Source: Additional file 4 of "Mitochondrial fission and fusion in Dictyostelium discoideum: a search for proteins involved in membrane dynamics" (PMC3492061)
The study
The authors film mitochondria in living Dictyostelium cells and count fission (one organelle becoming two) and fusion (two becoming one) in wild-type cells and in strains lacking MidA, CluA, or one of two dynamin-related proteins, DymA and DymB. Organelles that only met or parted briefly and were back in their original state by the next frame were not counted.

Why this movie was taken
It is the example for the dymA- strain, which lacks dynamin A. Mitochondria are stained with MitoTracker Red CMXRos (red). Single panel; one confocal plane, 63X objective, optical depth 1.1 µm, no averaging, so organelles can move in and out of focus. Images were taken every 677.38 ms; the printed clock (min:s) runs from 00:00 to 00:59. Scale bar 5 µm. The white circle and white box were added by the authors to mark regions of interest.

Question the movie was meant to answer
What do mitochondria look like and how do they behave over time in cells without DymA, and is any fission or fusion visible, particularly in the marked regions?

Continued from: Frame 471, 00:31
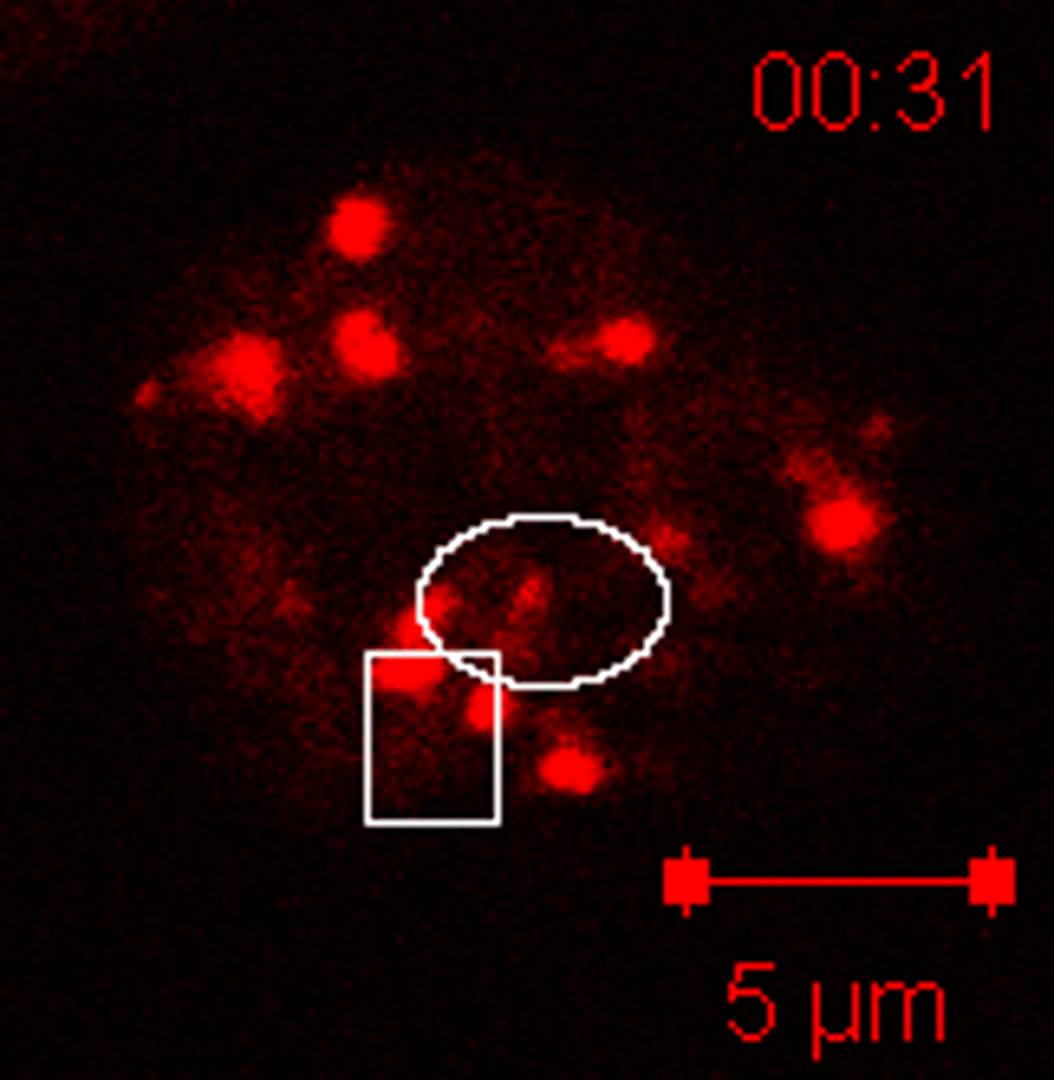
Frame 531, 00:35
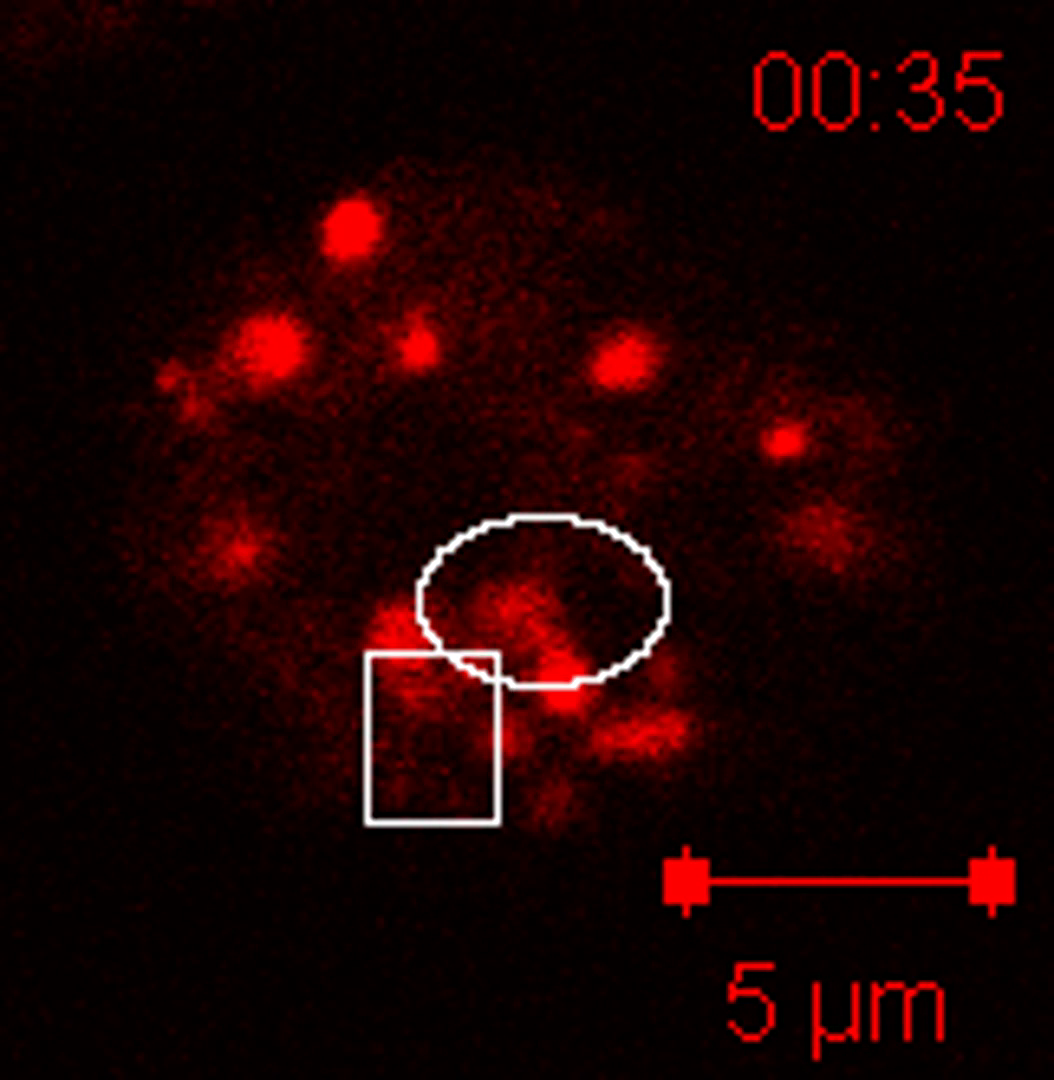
A mitochondrion in the circle may be starting to divide without DymA, but no separation is visible. The dim body there first sharpens into a compact one, probably by entering focus. It lengthens by 00:33 and develops two lobes about 0.7 µm apart, which remain together through the next image. By 00:35 the lower lobe reaches the circle's edge, while a broad blur lies about 1.4 µm away, still linked by signal. Stretching before fission or a second organelle drifting into focus fits.

Near the upper cell margin, a small companion closes on its larger neighbour from about 1 µm until only one body is visible. This is a new fusion candidate, though overlap would look the same.

Along the box, the chain of bodies loosens and dims, and the corner body disappears within one image, favouring contact plus focal loss. Below, a rod about 1.7 µm long sharpens from haze, so real elongation is uncertain. The small spot beside the largest mitochondrion stays about 1.7 µm away, behaving as an independent neighbour.

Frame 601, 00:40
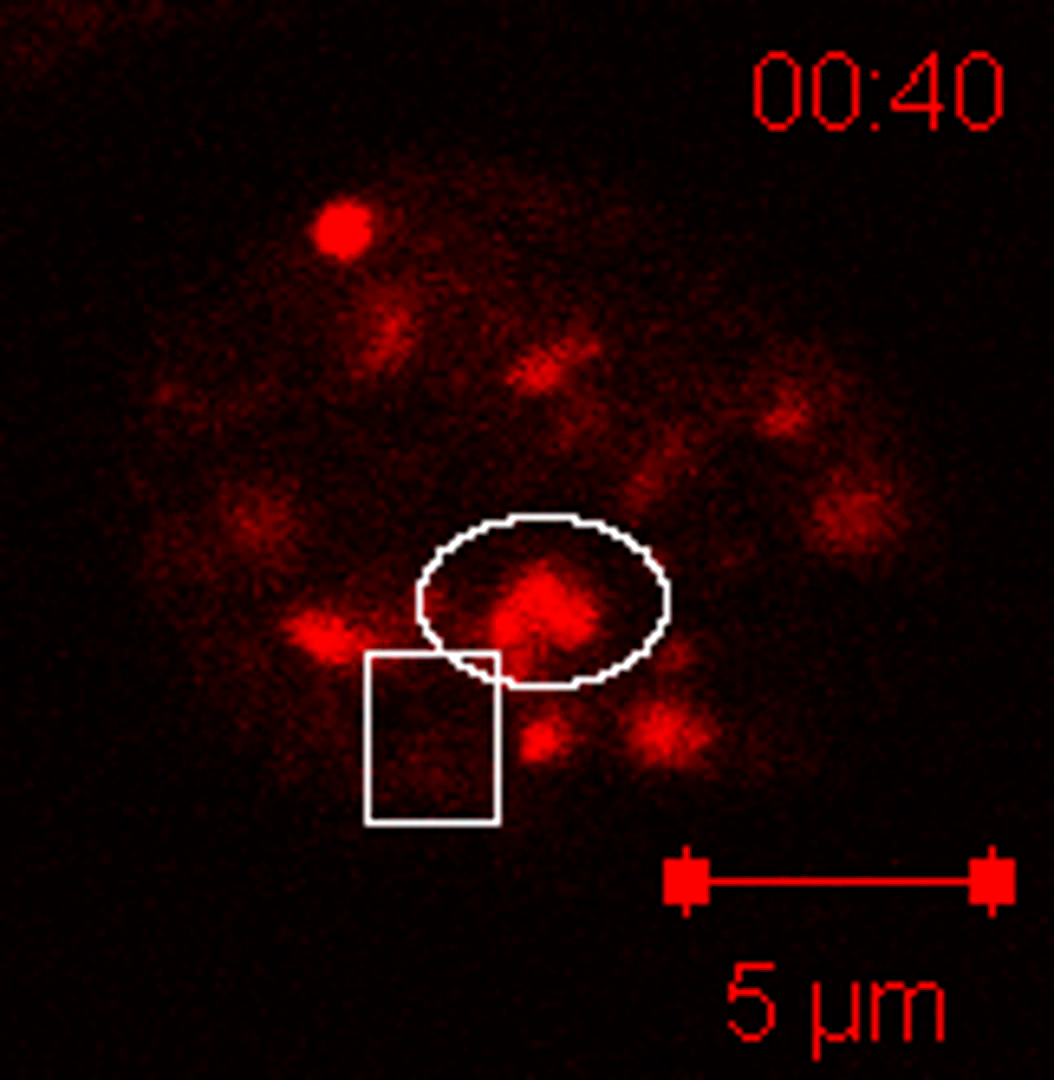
The mitochondria in the circle draw together, so my suggestion that one was starting to divide now looks unlikely. The linked blur and lobe become a small compact body beside a dimmer, broader one, which brightens and closes on it. A groove still separates them at 00:38, but by 00:40 they form one irregular mass about 1.7 µm across. This is a fresh fusion candidate without DymA, though tight packing or overlap fits equally well.

Below the circle, a small mitochondrion sharpens, approaches the rod to about 1.1 µm between centres, then parts to about 2 µm. That favours contact without fusion. The rod becomes more compact, probably by tilting or rounding up.

The largest mitochondrion fades in place while its small neighbours persist longer, so they probably lie at different depths. Near the upper margin, a compact body moves inward about 1.5 µm in two seconds, lengthening and dimming as it goes without dividing; this is probably motor-driven. A body seen once in the box may be the one that lies just outside it in the next two images.

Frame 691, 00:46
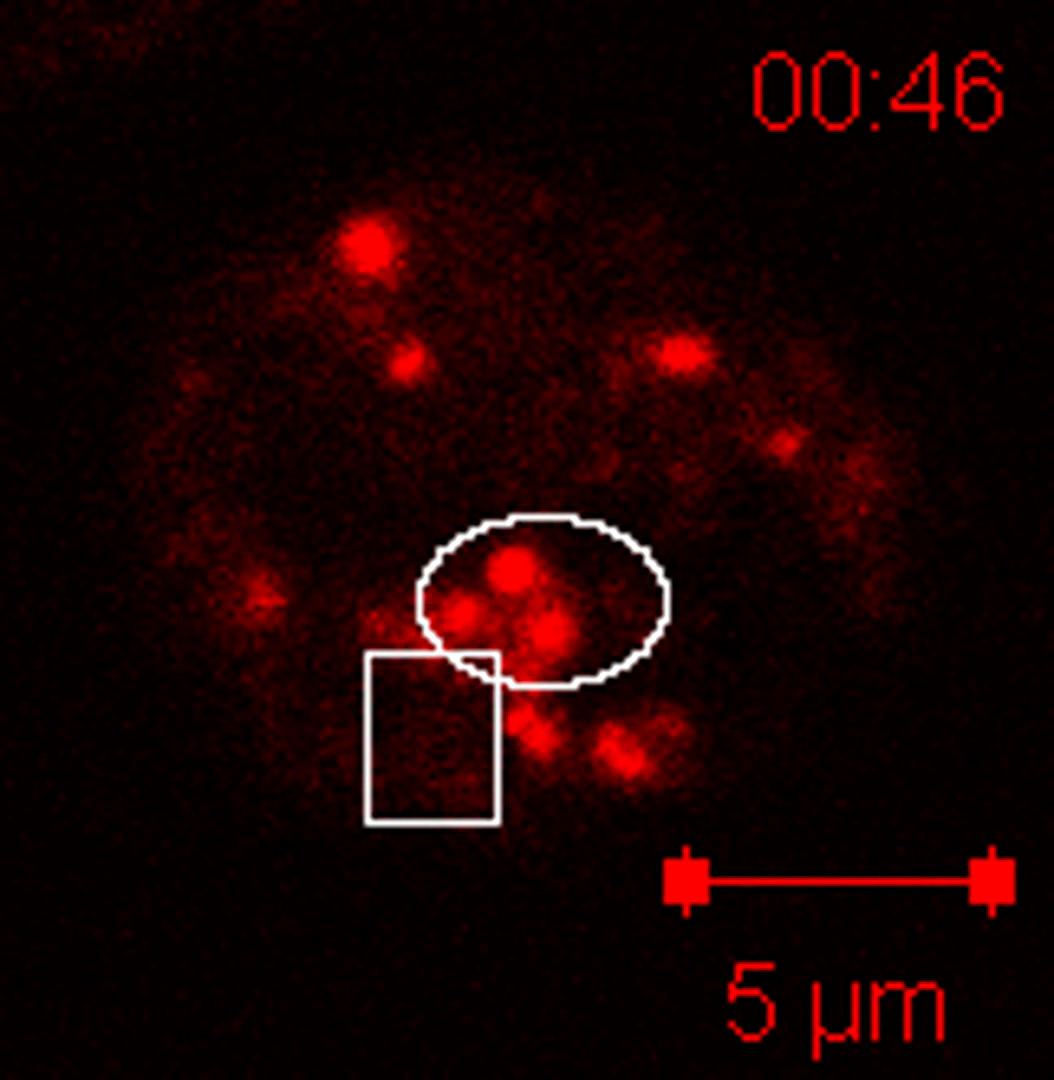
The irregular mass in the circle was probably packed, separate mitochondria, so I would withdraw it as a fusion candidate in this DymA-lacking cell. It stays clustered to 00:44, blurring as it goes, then resolves by 00:46 into three rounded bodies about 0.8 µm wide, with centres 1.1 to 1.4 µm apart. Three products from near-simultaneous fission are less likely than a cluster loosening as it returns to focus. The body nearest the box may be a newcomer: a mitochondrion travels along the box's upper edge to the circle, and dims there just as this body appears.

Toward the upper margin, the mitochondrion that had run inward turns round and moves about 2.7 µm back toward the arm in roughly five seconds, becoming compact without visibly dividing. At 00:42 it covers 0.9 µm in one image while a neighbour in the arm moves 0.9 µm the opposite way. Such opposed runs suggest motors on cytoskeletal tracks better than a shared cytoplasmic flow.

Below the circle, the small mitochondrion shifts inward and lengthens to about 1 µm without dividing. The former rod now lies beside a dimmer body, but a faint spot nearby earlier makes an arriving neighbour likelier than a fission product.

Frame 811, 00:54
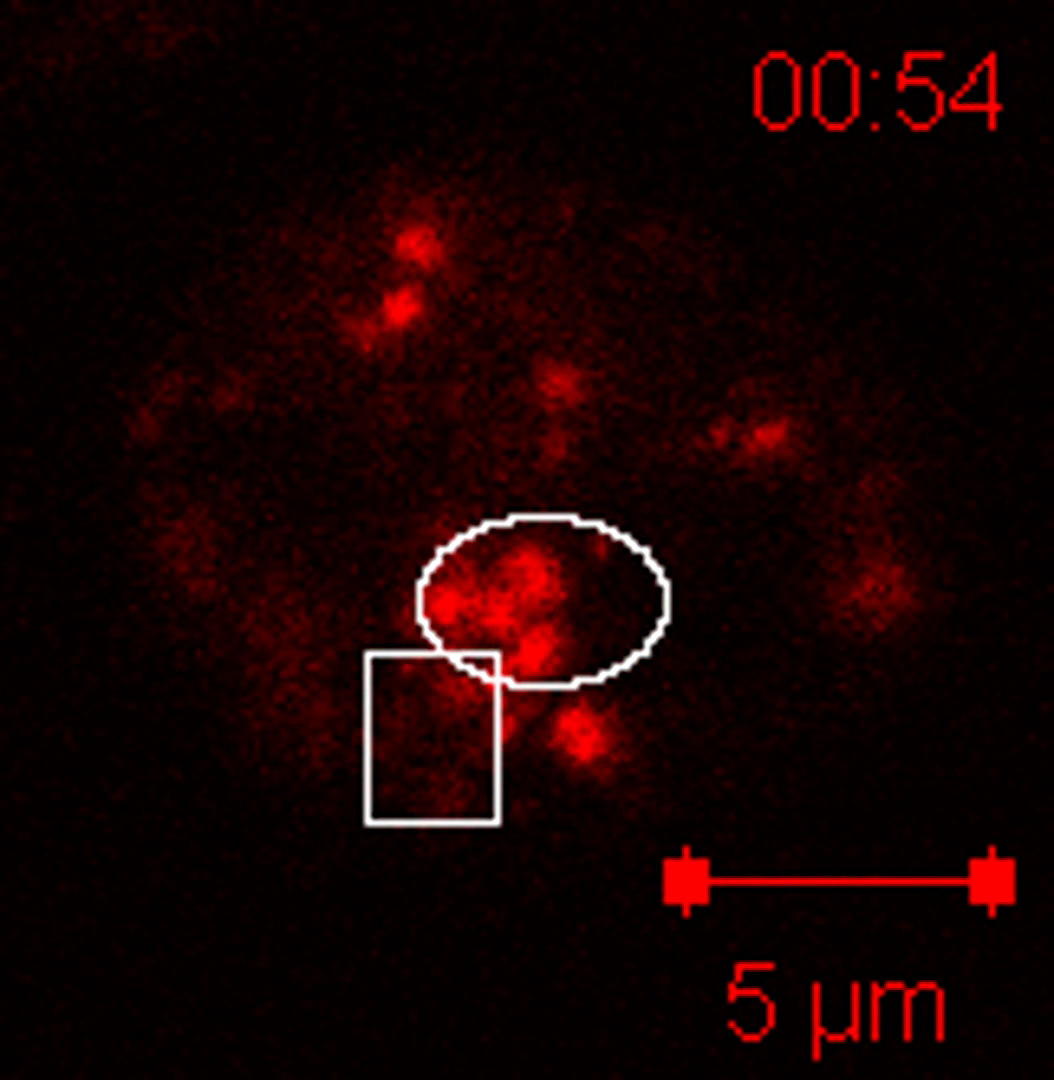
The clustered mitochondria in the circle again pack together and partly separate, which supports touching, overlapping organelles over stable fusion. The three rounded bodies blur into one mass by 00:47, and it keeps changing shape until at least three lobes stand out at 00:54. These lobes cannot be matched to the earlier bodies, so fusion and fission inside the cluster remain possible.

At the upper margin, a third mitochondrion appears between the large and small ones at 00:47, and a fourth, dimmer one lies beside it from 00:48. The third and the small one form an oblique rod by 00:50, look lobed again at 00:51, then leave one compact body. Fusion without DymA is possible, but one partner sinking out of focus fits as well.

The shuttling mitochondrion reverses again, running about 2.9 µm inward between 00:47 and 00:51, up to 1 µm in a single image, then dims and creeps back. Below the circle, the small mitochondrion shows as a round body and a streak about 0.8 µm apart at 00:47. The round part is gone one image later, while the streak draws into the circle's cluster. This could be division, but a neighbour that briefly came into focus fits better, as haze lay there first. The former rod's neighbour also fades.

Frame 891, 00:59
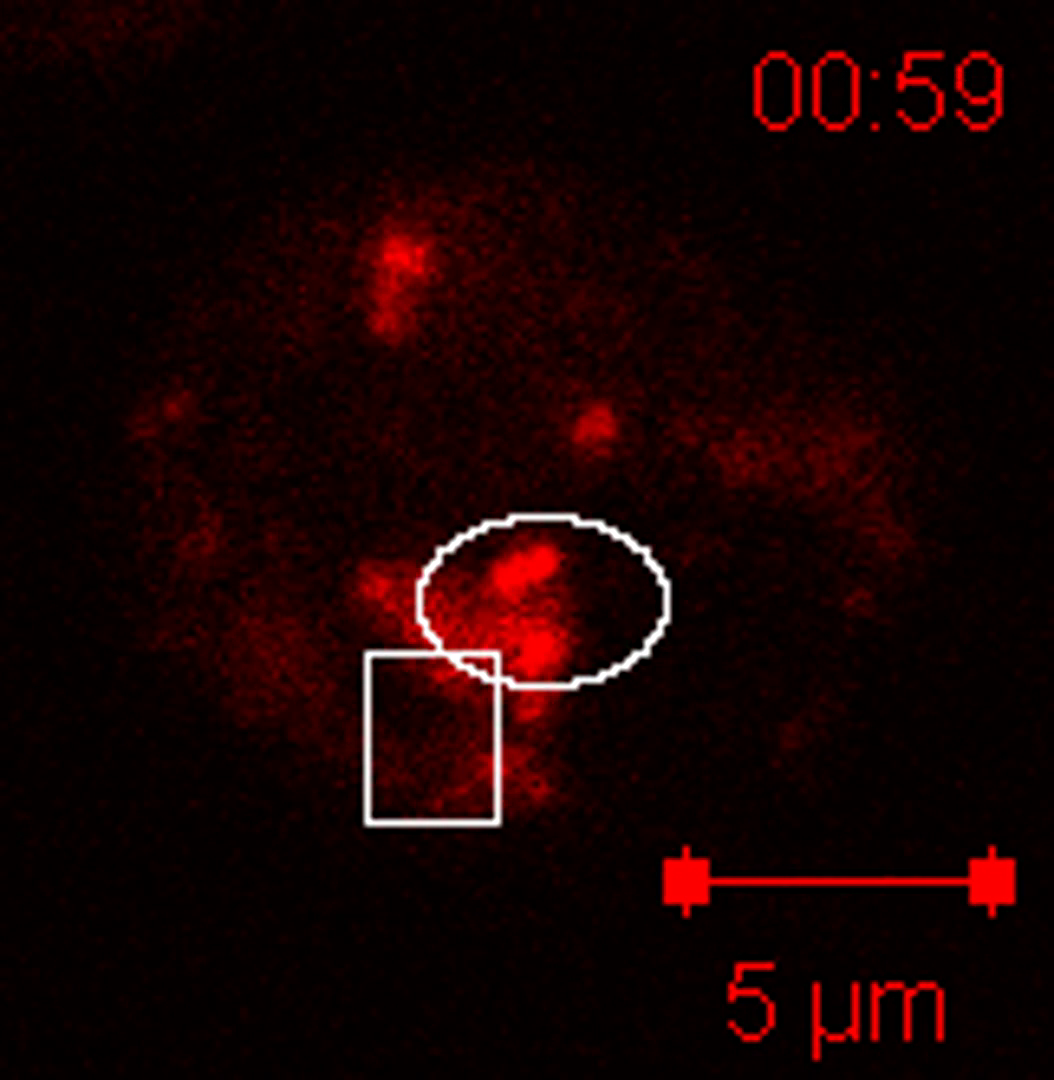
The mitochondria keep regrouping to the end of this DymA-lacking cell's movie, with no fission or fusion that can be called certain. In the circle, the packed group blurs by 00:57, then resolves into a short upper rod and a lower body about 1.3 µm apart by 00:59, while another lies just outside toward the box. This fits clustered organelles loosening and refocusing better than division, since several lobes were already distinct.

At the upper margin, two mitochondria dim together, then return by 00:57 as one elongated, two-lobed body that lasts into 00:59. This is a late fusion candidate, but the lobes remain about 1.0 µm apart, so close docking fits too.

The bright body below the circle becomes two faint patches in the last image, with no later image to test for division; focus loss is likelier. The discrete shapes and continued movement show that this cell tolerates losing DymA without its mitochondria collapsing into one network.

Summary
Mitochondria in *Dictyostelium* travel as mostly separate bodies that meet, part and may fuse or divide. This cell lacks DymA, a dynamin-related GTPase most similar to Drp1, which constricts mitochondria in mammals; DymA loss alters mitochondrial shape and function but caused no fission or fusion defect in earlier counts (PMC8565484). Here the mitochondria remain discrete spheres and short rods from 00:00 to 00:59, with no continuous network. They crowd in and around the circle and box. The boxed pair is joined by a narrow waist at 00:04, parts at 00:05 and stays apart to 00:08, up to 1.9 µm. Two bodies in the circle close up and become one at 00:23–00:24. From 00:27 to 00:30, one body near the upper margin resolves into two that move apart. In the circle, three bodies stand out at 00:46, pack together, and loosen again by 00:59. Elsewhere, single mitochondria run 1 to 3 µm, and one reverses repeatedly. Docking, overlap and movement through the thin optical slice could explain most regrouping, so matrix mixing and membrane scission remain inferred.

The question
The movie answers this partly. It clearly shows that mitochondria in this cell stay discrete and mobile without DymA. Fission and fusion are possible but not proven. In the paper's companion movies the box marks a fission and the circle a fusion; if that holds here, the likely marked events are the boxed pair's parting (00:04–00:08) and the circle's joining (00:23–00:24). Both outlast one image, and the circle's total signal stays nearly constant as two become one. Against them, the boxed bodies were separate at 00:00 and met again after 00:08, and the circle's merged body blurs by 00:25. The upper-margin pair (00:27–00:30) is a further fission candidate, although two lobes were already visible at 00:27. The boxed pair's joining (about 00:18–00:20) soon breaks up, and the two-lobed body at the upper margin (00:57–00:59) comes too late to test. One cell cannot show whether DymA alters either rate.

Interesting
1. Mitochondria stay crowded around the circle and box while others are scattered. They may gather near the nucleus-associated centrosome or be tethered to one another. I am confident of the crowding, but not of the cause. Labelled tubulin and nuclei would locate the cluster, and photoactivatable matrix GFP would separate docking from content mixing.

2. Transport is stop-and-go and two-way. What appears to be one mitochondrion near the upper margin runs about 2 µm inward (00:38–00:40), 3 µm back (00:41–00:47), 2.9 µm inward (00:47–00:51) and outward again, with single steps reaching 1.5 µm/s; wild-type mitochondria averaged about 0.165 µm/s in another study, where microtubules mattered most for speed (PMC4801864). At 00:42 a neighbour runs the opposite way, which argues against simple flow. Opposed motors on one microtubule could explain this; fast volumes with labelled tubulin, with and without nocodazole, would test it.

3. The cell's signal falls to about half between 00:00 and 00:59, with the diffuse haze falling alongside the mitochondria. The companion wild-type and *midA*- cells lose a similar share, so bleaching is likelier than an effect of losing DymA. Light could still harm the organelles, because CMXRos acts as a photosensitiser and irradiation can depolarise mitochondria in human cells (PMC6009383). Different light doses, with a matrix marker and a reversible potential dye, would separate bleaching from damage.

